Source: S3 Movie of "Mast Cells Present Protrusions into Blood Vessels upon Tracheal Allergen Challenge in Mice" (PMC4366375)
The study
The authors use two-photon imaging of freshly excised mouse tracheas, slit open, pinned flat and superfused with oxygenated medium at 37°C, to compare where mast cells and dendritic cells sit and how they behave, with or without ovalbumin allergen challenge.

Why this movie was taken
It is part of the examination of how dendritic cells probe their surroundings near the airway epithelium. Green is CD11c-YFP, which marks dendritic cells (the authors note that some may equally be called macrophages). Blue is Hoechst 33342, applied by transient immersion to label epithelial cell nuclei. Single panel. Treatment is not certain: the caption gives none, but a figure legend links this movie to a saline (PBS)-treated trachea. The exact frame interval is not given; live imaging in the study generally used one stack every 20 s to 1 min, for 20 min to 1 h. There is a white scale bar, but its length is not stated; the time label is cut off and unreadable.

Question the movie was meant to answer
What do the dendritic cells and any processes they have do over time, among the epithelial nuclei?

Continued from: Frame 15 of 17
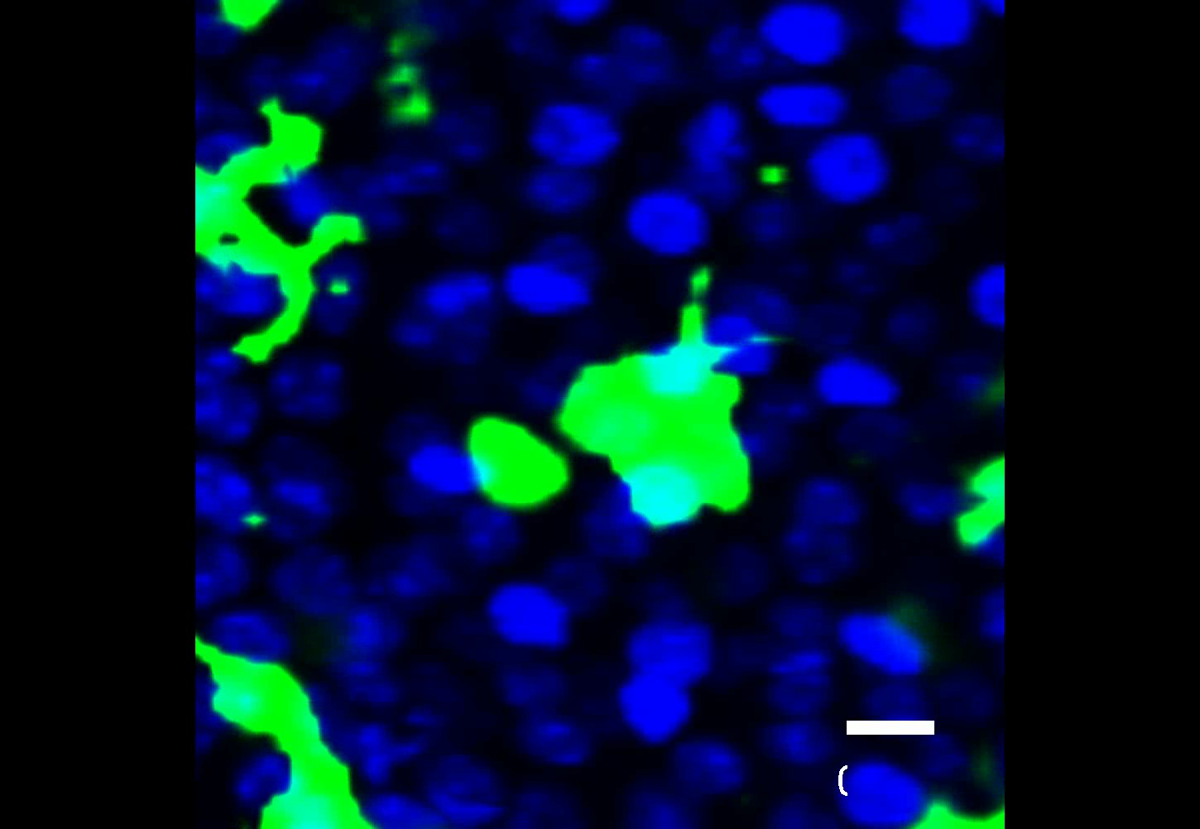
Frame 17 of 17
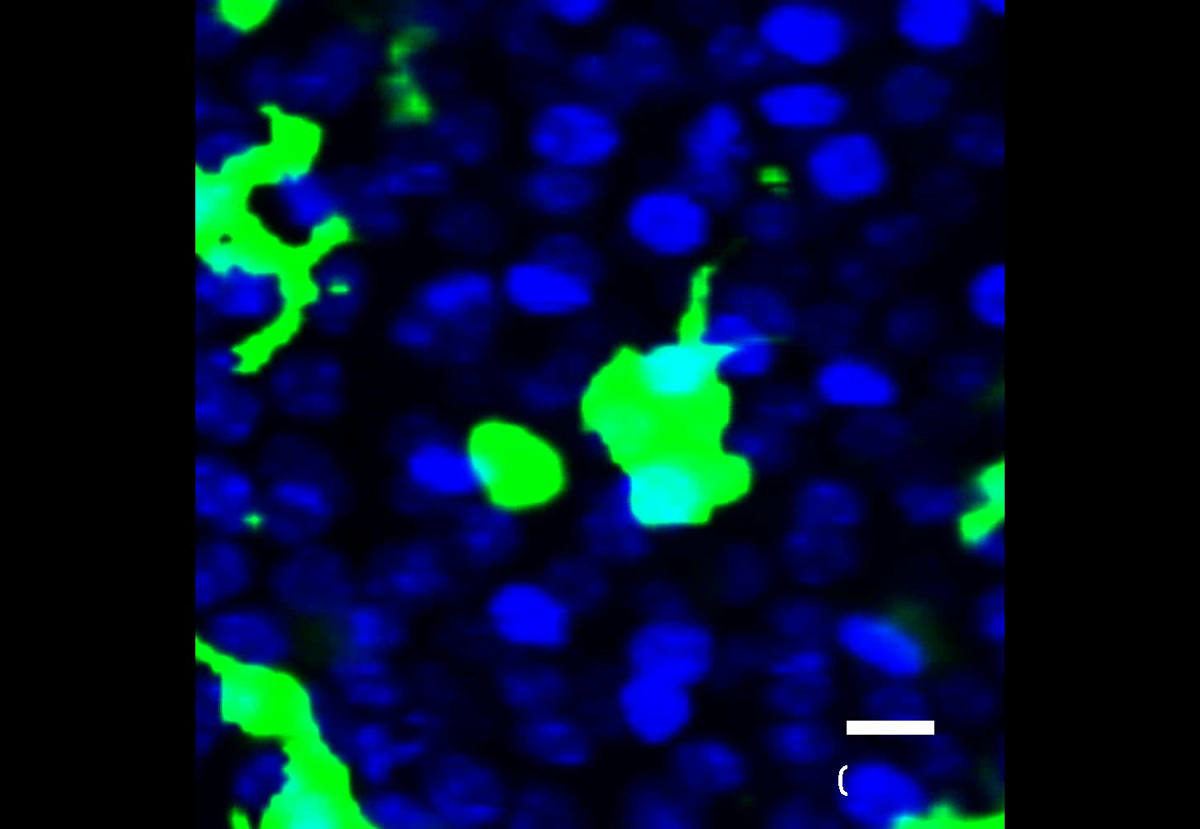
The large CD11c-YFP cell gathers in its body while its two processes part ways, so it ends the movie still active in a fixed place. The bent stalk first thins but becomes continuous across its former neck, then thickens from the root without clearly lengthening. A very faint thread appears beyond its tip, at the angle used earlier. This could be a new tip that cytoplasm will follow, or a thin strand that never left. The process over the neighbouring nucleus instead brightens briefly and then fades to a thread, which weakens the cell-wide contraction idea and favours separate local control.

The lobe facing the smaller cell withdraws, reopening the space between them. The opposite flank pulls in above a lower lobe, which pushes outward and down and then rounds up, leaving a notch. The smaller cell stays rounded, and the branched cell narrows an arm tip.

Across the movie, this cell repeatedly extends and retracts processes without migrating relative to the epithelial nuclei, which themselves shift together by only about a third of a nuclear width. Antigen uptake and lasting contact with the smaller cell are not shown.

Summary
Dendritic cells in the airway lining can survey an area without leaving their place, by moving their edges and processes among epithelial cells. Without a known interval, times are frame numbers. At 20 s to 1 min per frame the movie would span roughly 5 to 16 min; another movie of this study runs at about 1.2 min per frame, which would make it nearly 19 min.

The large CD11c-YFP cell begins with two fine processes, one continued by a beaded trace toward the next nucleus (frame 1); that far stretch is lost by frame 3. It extends both processes by frame 5, withdraws at frame 7, rebuilds at frames 8 and 9, and keeps both extended from frame 11 to 13. Both shorten at frame 15; at frame 17 the bent stalk thickens again while the other fades to a thread. Meanwhile its body shifts lobes from side to side, most clearly toward the smaller cell at frames 3, 10, 12 and 15. The smaller cell sharpens and rounds only slightly, and the branched cell mostly reshapes its arm tips. The epithelial nuclei drift together by about a third of a nuclear width, mostly between frames 3 and 9. Relative to them, the centre of the large cell's body stays within about a quarter of a nuclear width. Actin and myosin probably drive these changes, but neither is labelled.

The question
The movie answers the question partly. It clearly shows that one dendritic cell repeatedly extends and retracts processes among epithelial nuclei while its body changes shape without migrating (frames 5, 7, 8, 11, 15 and 17). One process passes along or over a neighbouring nucleus to the near edge of the next, and a faint trace at frame 13 runs to that nucleus's far end. The branched cell keeps its overall form and moves mainly its tips, and the smaller cell makes only short points.

The movie does not show whether processes run between epithelial cells or reach the lumen, because membranes and depth are not visible. It shows no antigen uptake or lasting cell contact; a faint YFP link to the smaller cell at frames 1 and 2 leaves a brief contact possible. Some fading could be movement out of the optical section, but the sharpness of nearby nuclei does not rise and fall with the processes. With treatment uncertain and no comparison, it cannot test the effect of allergen.

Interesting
1. One process reuses a path. It passes the same nucleus at frames 5, 8, 11 and 13, and the beaded YFP at frame 1 lies on nearly the same line, within about a tenth of a nuclear width. An epithelial junction or groove may guide it, or a thin strand may persist and refill. I am fairly sure of the reuse, but not of the cause. Membrane-labelled epithelium and faster, finer stacks would distinguish these.

2. The two processes are only partly synchronized. They extend together by frames 5 and 11 and shorten together at frame 15. They differ at frame 6, when the stalk reaches farther as the other dims, and at frame 17. This suggests local control with occasional shared contraction; confidence is moderate, from one cell. Lifeact imaging with Arp2/3, formin or myosin inhibitors, measuring both lengths in many cells, would test it.

3. Neighbouring CD11c-YFP cells differ in shape and activity. The smaller cell stays compact, while the branched cell holds its arms. In mouse conducting airways, branched cells in the epithelium are described as sessile and amoeboid cells beneath it as motile [PMC7053491]; the large compact cell here stays in place, so it does not fit that pattern simply. These could be different subsets, including macrophages, or one type in different states or depths. The difference is clear, but its meaning is uncertain. Staining the same imaged cells for CD103, CD11b and CD64 would test this, as would longer tracking for switching between forms.

